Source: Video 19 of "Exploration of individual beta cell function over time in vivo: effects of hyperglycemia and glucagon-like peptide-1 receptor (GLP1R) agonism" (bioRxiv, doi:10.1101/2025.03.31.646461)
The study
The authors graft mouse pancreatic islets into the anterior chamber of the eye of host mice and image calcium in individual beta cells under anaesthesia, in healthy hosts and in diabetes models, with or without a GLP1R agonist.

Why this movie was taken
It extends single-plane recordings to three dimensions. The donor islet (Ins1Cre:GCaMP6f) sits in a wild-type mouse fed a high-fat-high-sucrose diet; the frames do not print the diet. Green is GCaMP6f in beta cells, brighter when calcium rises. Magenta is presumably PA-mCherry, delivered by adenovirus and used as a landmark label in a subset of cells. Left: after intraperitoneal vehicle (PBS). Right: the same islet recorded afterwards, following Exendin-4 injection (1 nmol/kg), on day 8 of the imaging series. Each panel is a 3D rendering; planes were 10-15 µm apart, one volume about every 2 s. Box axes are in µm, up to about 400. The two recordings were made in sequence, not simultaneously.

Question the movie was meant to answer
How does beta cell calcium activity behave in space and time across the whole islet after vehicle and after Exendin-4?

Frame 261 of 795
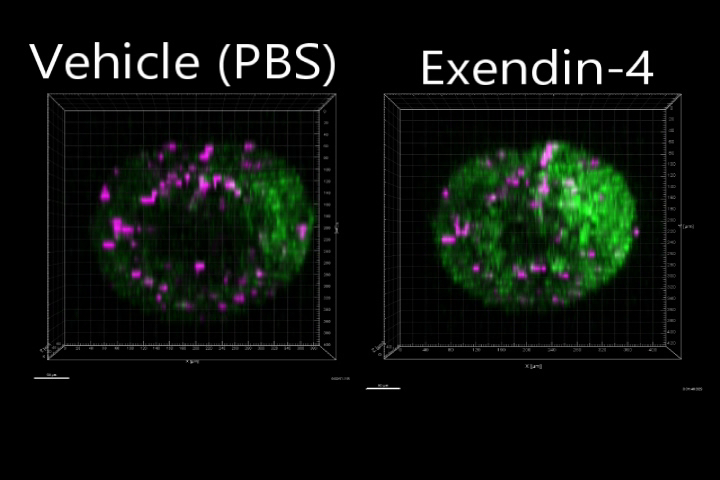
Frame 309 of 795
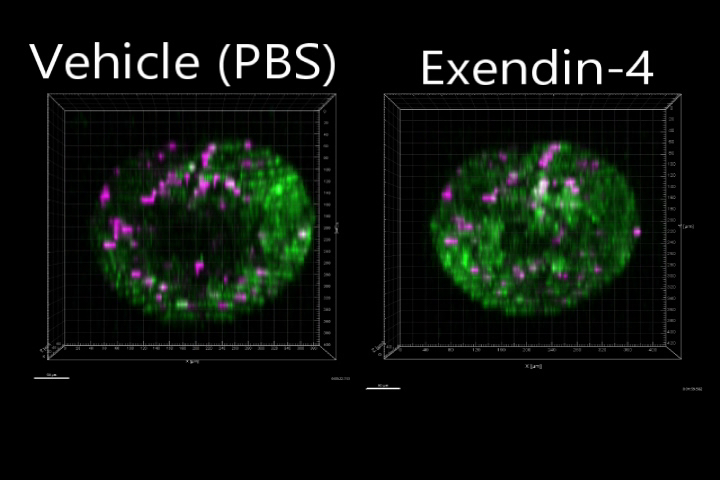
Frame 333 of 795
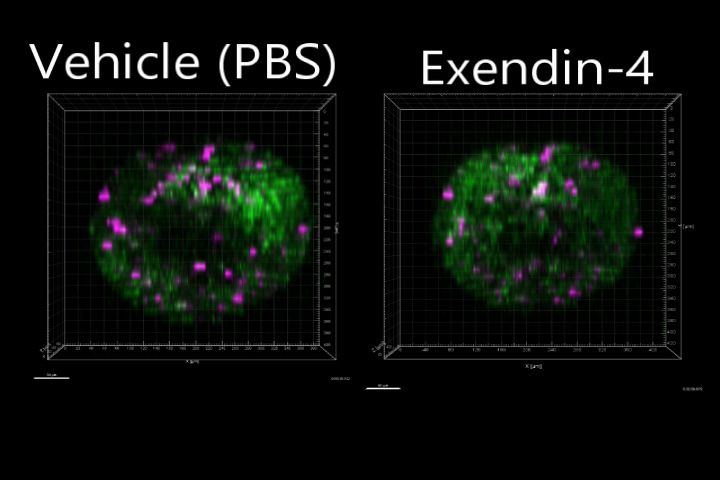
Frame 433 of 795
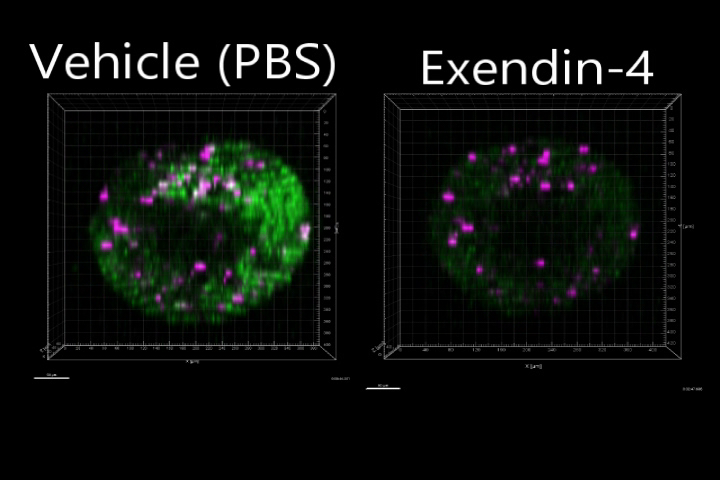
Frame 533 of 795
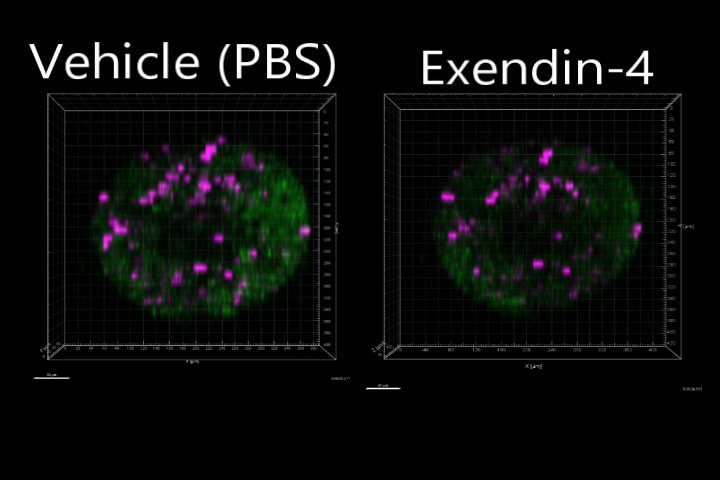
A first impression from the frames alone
Activity may circulate around the islet as a re-entrant wave during the steady-beat phase. The notes describe a one-way handover from second flank to lower edge to first flank. The frames suggest the loop may close. At 363 the lower first flank and lower edge are lit. At 408 the first flank and upper inner rim are lit while the second flank is dimmer. At 430-433 the upper inner rim and second flank are bright together. At 453 the lower edge and first flank lead again, and at 476 the second flank and upper rim are back. There is little shared silence between turns. In coupled excitable tissue a wave can circulate around a poorly excitable centre, and its period is then set by path length and recovery rather than by a pacemaker. That would account for the roughly 29 s beat, the missing quiet phase and the involvement of the upper rim, but circulation here is my inference. A chain of phase-lagged regional oscillators could look the same.

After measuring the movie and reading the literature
Islet waves reverse direction rather than circle
In one mouse islet on a fattening diet, calcium activity did not run round and round the visible rim: it spread from the right side in four beats and then, after one odd double beat, began on the left in the next three.

Does activity circulate round this islet's rim as a re-entrant wave? On the visible projection, no: the order reverses instead. Two checks were not made: a non-rotating negative control for the winding measure, and winding without the weak upper-left sectors.

The reader's snapshots are accurate. Measured continuously, they come from two kinds of beat. In 4 of 4 beats from 253 to 410 the right flank rises before the left, and activity leaves it along two arms, through the bottom to the left and through the top to the upper inner rim. In 3 of 3 beats from 411 to 541 the left or lower left rises first and the top last. The margin is clear in two of those three; beat E leads by only about one volume, and the left response is weak in E and G. The left lags the right by two volumes in A-C (r=0.82) and leads by three in E-G (r=0.57). The apparent loop joins a right-led beat to left-led ones.

A circulating wave must wind through one full turn. Winding was zero in 32 of 41 volumes, +1 in four and -1 in five; synthetic rotating waves with real noise were detected in 100%, or 86% with the upper-left sector left as recorded. The upper-left rim was nearly flat in 6 of 7 beats. Beats last about 19-24 s, not 29 s; shared rests are brief (369-377, 445).

Results against my reading: over the whole recording winding was non-zero in 22% of volumes here, against 1-2% in the chow islet of video 18. I attribute this to poorly phased weak sectors, by inference. Upper-left phase was incoherent in E-G. Fig. 4H's arrowed leader is lower left early on, where I find right-led beats. A path through unimaged depth stays possible.

One event is odd. After the fourth beat the left flank and upper inner rim brighten again while the right rests, and the next beat runs the other way. It may be an echo, but it was seen once and a small focus shift overlaps it.

What is seen is a change of first-rising flank in one islet. Why it changed, and whether regions conduct to one another or merely oscillate with a lag, is untested. The reversal was not tested in the 2D HFHS movies, which were viewed only as kymographs.

The source paper plots no per-beat origin or phase (Fig. 4, SFig. 3). Changing origin is known: the wave axis shifted substantially in 57% of 25 isolated islets (PMC11820133). What remains new is one in vivo HFHS example.

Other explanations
1. Sustained circulation round the visible rim: about 4%. For: real phase lags, brief quiet, 9 of 41 volumes with non-zero winding, 22% over the whole recording. Against: those 9 have opposite signs in two short runs (4 and 5 volumes, under half a beat each); 32 of 41 are zero where the control gives 86-100%; direction reverses; upper-left rim nearly flat in 6 of 7 beats. A circuit through unimaged depth cannot be excluded.

2. One partial turn or echo at D-to-E, triggering the reversal: about 15%. Compatible with the best explanation. For: second rise of left and upper inner rim, winding -1 at 409-425, upper-left activity only in D. Against: seen in 1 of 7 beats; second rises are modest; activity does not continue through the top to the right (top 428, right 420); a focus shift overlaps it.

3. Focus or position shift fakes the order: about 10% for the D event, under 5% for the reversal. Landmark correlation is 0.73-0.84 at 381-409, 0.94 by 417. Beat E (417 on) is measured with landmarks restored; F and G were not checked frame by frame, but the a check trace shows no comparable shift there.

4. Weakly coupled regional oscillators with drifting phase, as mechanism: about 40%; not separable from conduction here. For: in beat H the left is silent while the right beats.

5. Rendering blocks: about 5%. Edges near the midlines are sharp; lag-correlation maps show mostly irregular outlines, but an edge near x=145 and a dim upper-left quadrant remain unexplained.

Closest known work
Nearest: PMC11820133 (opened by passages). 3D light-sheet imaging of isolated mouse islets: peripheral leaders change between oscillations as the wave axis rotates; substantial change in 57% of 25 islets. Same: wave origin moves between beats. Differs: ex vivo, 3-5 min oscillations, no HFHS graft; its 'rotation' is a change of axis between beats, not circulation. What is left as new: one example of such a flip in a grafted islet in an HFHS host in vivo, at about 20 s beats.
PMC5743929 (opened by passages): beta cell wave clusters that can collide and merge; in passages returned, spirals appear only in a cited astrocyte title.
PMC10027448 and PMC11952499, opened by keyword: no match for my terms.
PMC11177084: listing only, not opened; in vivo eye-graft imaging.
Eight searches found no islet re-entry paper: weak evidence of absence.

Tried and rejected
Whole-panel registration was locked by the static grid; thresholded magenta landmarks were used instead. Winding +1 at 325-337 was not taken as circulation: it is 4 volumes, and upper-left sectors have amplitudes from about a third down to a twentieth of the right flank. This is inference; winding without those sectors was not rerun. Tile seams were checked by correlation maps and not fully excluded. Automated lead angle per beat agrees on sides (right for 313, 349, 393; left or lower left for 429, 473, 517) but is coarse.

